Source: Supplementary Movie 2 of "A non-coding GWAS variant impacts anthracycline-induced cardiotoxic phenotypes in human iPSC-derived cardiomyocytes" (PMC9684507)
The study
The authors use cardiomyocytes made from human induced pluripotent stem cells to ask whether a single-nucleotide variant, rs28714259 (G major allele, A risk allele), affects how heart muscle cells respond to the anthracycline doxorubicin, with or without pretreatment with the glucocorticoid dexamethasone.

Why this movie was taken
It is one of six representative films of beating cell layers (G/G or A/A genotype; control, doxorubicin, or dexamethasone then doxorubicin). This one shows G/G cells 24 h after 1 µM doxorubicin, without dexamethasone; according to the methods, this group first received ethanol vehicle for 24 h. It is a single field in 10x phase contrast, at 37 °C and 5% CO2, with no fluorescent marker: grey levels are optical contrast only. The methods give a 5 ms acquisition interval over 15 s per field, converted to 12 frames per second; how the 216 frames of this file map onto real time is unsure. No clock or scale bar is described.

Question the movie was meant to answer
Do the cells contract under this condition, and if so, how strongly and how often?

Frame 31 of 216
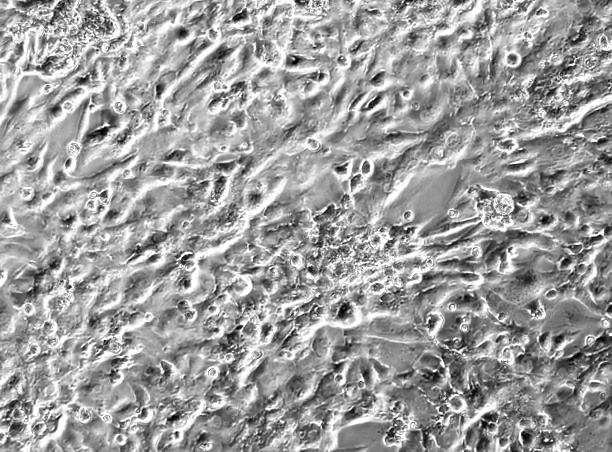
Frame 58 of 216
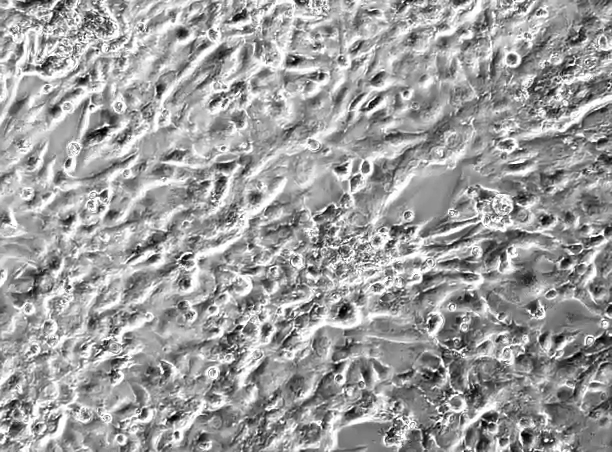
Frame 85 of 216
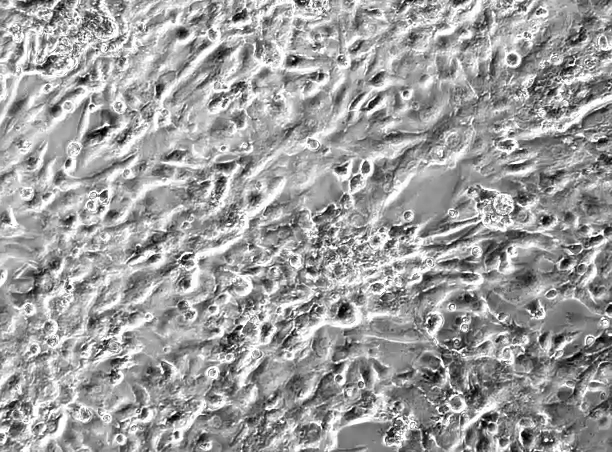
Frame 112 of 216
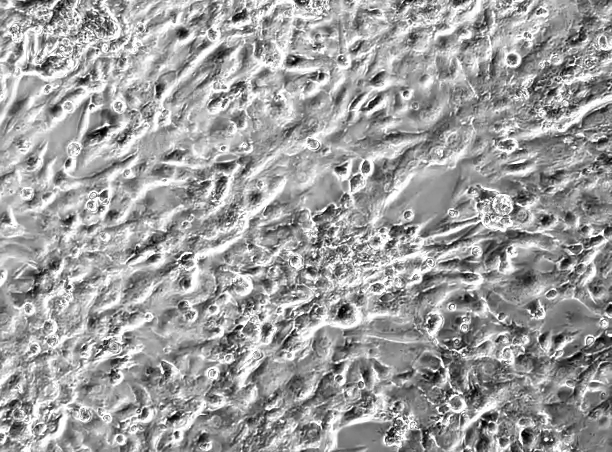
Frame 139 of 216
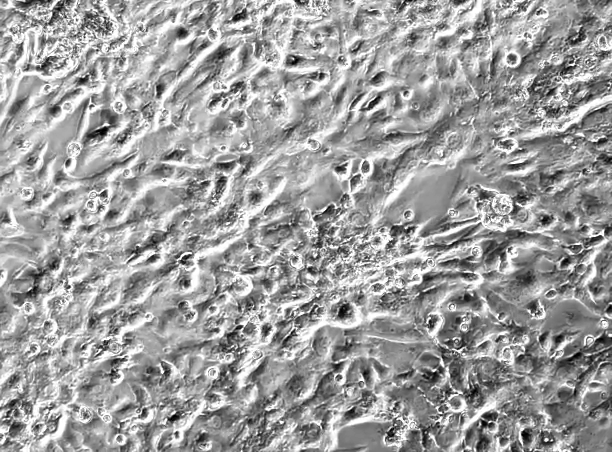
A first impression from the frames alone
Pauses last about one and a half basic cycles, not two, so they do not look like simple dropped beats. The notes' beat peaks give a basic gap of about 6 frames, while the pauses are about 8 to 10 frames (5 to 14, 50 to 60, 84 to 93, 119 to 128, 153 to 162, 168 to 177, 191 to 200). One missed firing of a steady pacemaker, or one fully blocked impulse with constant conduction time, should give a gap near 12, and none appears. Runs of beats ending in a pause shorter than two cycles are the textbook signature of Wenckebach-type exit block, in which conduction delay grows until one impulse fails. Assuming one hidden failure per group, the hidden period is about 5 to 6 frames for most groups but nearer 4.5 for the 119 to 128 gap, so the fit is suggestive and imperfect. A pacemaker reset by an early beat, competing pacemakers, or slowed diastolic depolarisation remain possible. The earlier notes offered missed firing or block without using this constraint.

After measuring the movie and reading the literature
Heart-cell pauses last under two beats
In one film of a doxorubicin-treated sheet of human heart cells, all 9 pauses among 30 beat-to-beat gaps last only about 1.4 to 1.5 normal cycles, which is too short for a simply skipped beat and also does not fit a steady source whose signal gradually fails to get out (Wenckebach block); the cause was not tested.

What is untested comes first: the film records motion, so the electrical cause of the pauses cannot be shown, and one film per condition allows no claim about drug or genotype.

What is seen is firm. The sheet beats as one in all 24 regions measured. Of 30 gaps between 31 beats, 21 last about 6.1 frames and 9 last 7.9 to 9.4, a ratio of 1.41 by half-rise and 1.49 by peaks. None is near two cycles. The first reader was right, though two pauses were missed and some come back to back. The sheet is quiet in the pauses. The next beat is the largest and the one after it the smallest, with a fading strong-weak alternation. Five duplicated frame pairs exist, but removing them worsens agreement with the published time axis. On that axis a normal gap is 0.46 s and a pause 0.62-0.75 s.

The proposed Wenckebach block from a steady source is not supported. It would need a hidden period anywhere between 3.95 and 5.74 frames, with a misfit of 1.68 frames; simulated block of that kind stays below 0.86. Gaps do not shorten before pauses in the 4 groups that can be tested, as they do in typical sinoatrial Wenckebach. Atypical block is not excluded.

A fast three-frame driver conducted 2:1 and 3:1 looked attractive, since 7 of 8 groups give almost the same unit. But the beats are less regular on that grid than a steady driver would make them (0.50 against at least 0.56).

Over 8 groups each pause adds about 2.3 frames, whatever the number of beats before it. A source that is reset or briefly slowed is the simplest reading. It is inferred, and against it no early beat is seen and relaxation before pauses is not prolonged. Competing pacemakers cannot be resolved at this frame rate.

In the other five films, 1 of 95 gaps falls in the same range, in the control of the same genotype label.

The paper passages read give mean strength and rate only. Fig. 3g nevertheless draws this rhythm: the trace labelled AA genotype, Dox matches the first 19 beats of this film, labelled G/G (residual 21 ms, gap r 0.93; amplitude r 0.94). The next best film fits much worse. The trace was read by eye, and one automatic beat list missed the match. One label is probably wrong; which one is unknown, and the pooled data were not tested.

The short pauses are therefore real, drawn in the paper without analysis, and of a known non-compensatory kind.

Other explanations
1. Wenckebach-type exit block from a steady source (first reader), about 8%. For: 9 of 9 pauses under two cycles; grouped beats (PMC12905712). Against: hidden periods would run from 3.95 to 5.74 frames; misfit rms 1.68 (1.79 by peaks), where true data of this kind give at most 0.86 in 95% of simulations; no progressive shortening. An atypical form, or a source that changes rate, is not excluded.
2. Fast hidden driver of about 3 frames (0.23 s), conducted 2:1 and sometimes 3:1, about 5%. For: unit 2.93-3.06 frames in 7 of 8 groups; rms 0.48. Against: the other group gives 2.63; beat-time coherence is 0.50, whereas a steady driver would give 0.77-0.90 at 0.3 frame noise and 0.56-0.78 at 0.45; not above a null with no lattice (p 0.5-0.9; p 0.70); intercept/slope 0.38 against 0.5. Only a driver of wandering rate survives.
3. Competing pacemakers, about 20%. Median region lags stay within about 0.2 frame, so a change of origin cannot be resolved: untested.
4. Single dropped beat or one fixed-delay block, under 2%: 0 of 30 gaps near 12.
5. Frame loss or duplication, under 3%: amplitude tracks the gaps, and the published trace has the same gaps.
6. Remainder: unknown.

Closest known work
Nearest opened: PMC9684507 (source, passages): plots the same beats in Fig. 3g, under the other genotype label. Left as new: the gap ratio, and the test against a dropped beat, Wenckebach block and a fast driver.
PMC12905712 (opened in full): clinical sinoatrial Wenckebach; same non-compensatory pause, but with progressive shortening, absent here.
PMC12900431 (passages opened): phase resetting of human iPSC-cardiomyocyte spheroids explains complex arrhythmias; supports reset as possible, but uses optogenetic stimulation.
PMC10364322 (passages opened): doxorubicin on iPSC-cardiomyocytes on electrode arrays; lost T-wave and stopped beating; no pause ratios in the passages read.
PMC4337365 (passages opened): review of pacemaker pauses and exit block.
PMC11666346 (abstract opening only): alternans in iPSC-cardiomyocytes, like the strong-weak beats after pauses.
PMC7956936 (abstract opening only): anthracycline impedance study.

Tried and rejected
Steady source with one failure per group: rejected in checks, with simulated positive controls. Three-frame lattice: attractive by eye, below what a true lattice gives and not above null. A general scan for any hidden period found none better than chance (p 0.70). Concealed mechanical beat before pauses: no slowed relaxation. First block map of motion in pauses failed on blocks with zero activity; redone with a threshold. Removing duplicate frames worsens the fit to the figure. Apparent 3-7 frame gaps in Movies 3 and 4 were mostly double-counted shoulders. Assigning the near-regular Fig. 3g traces to movies: ambiguous.

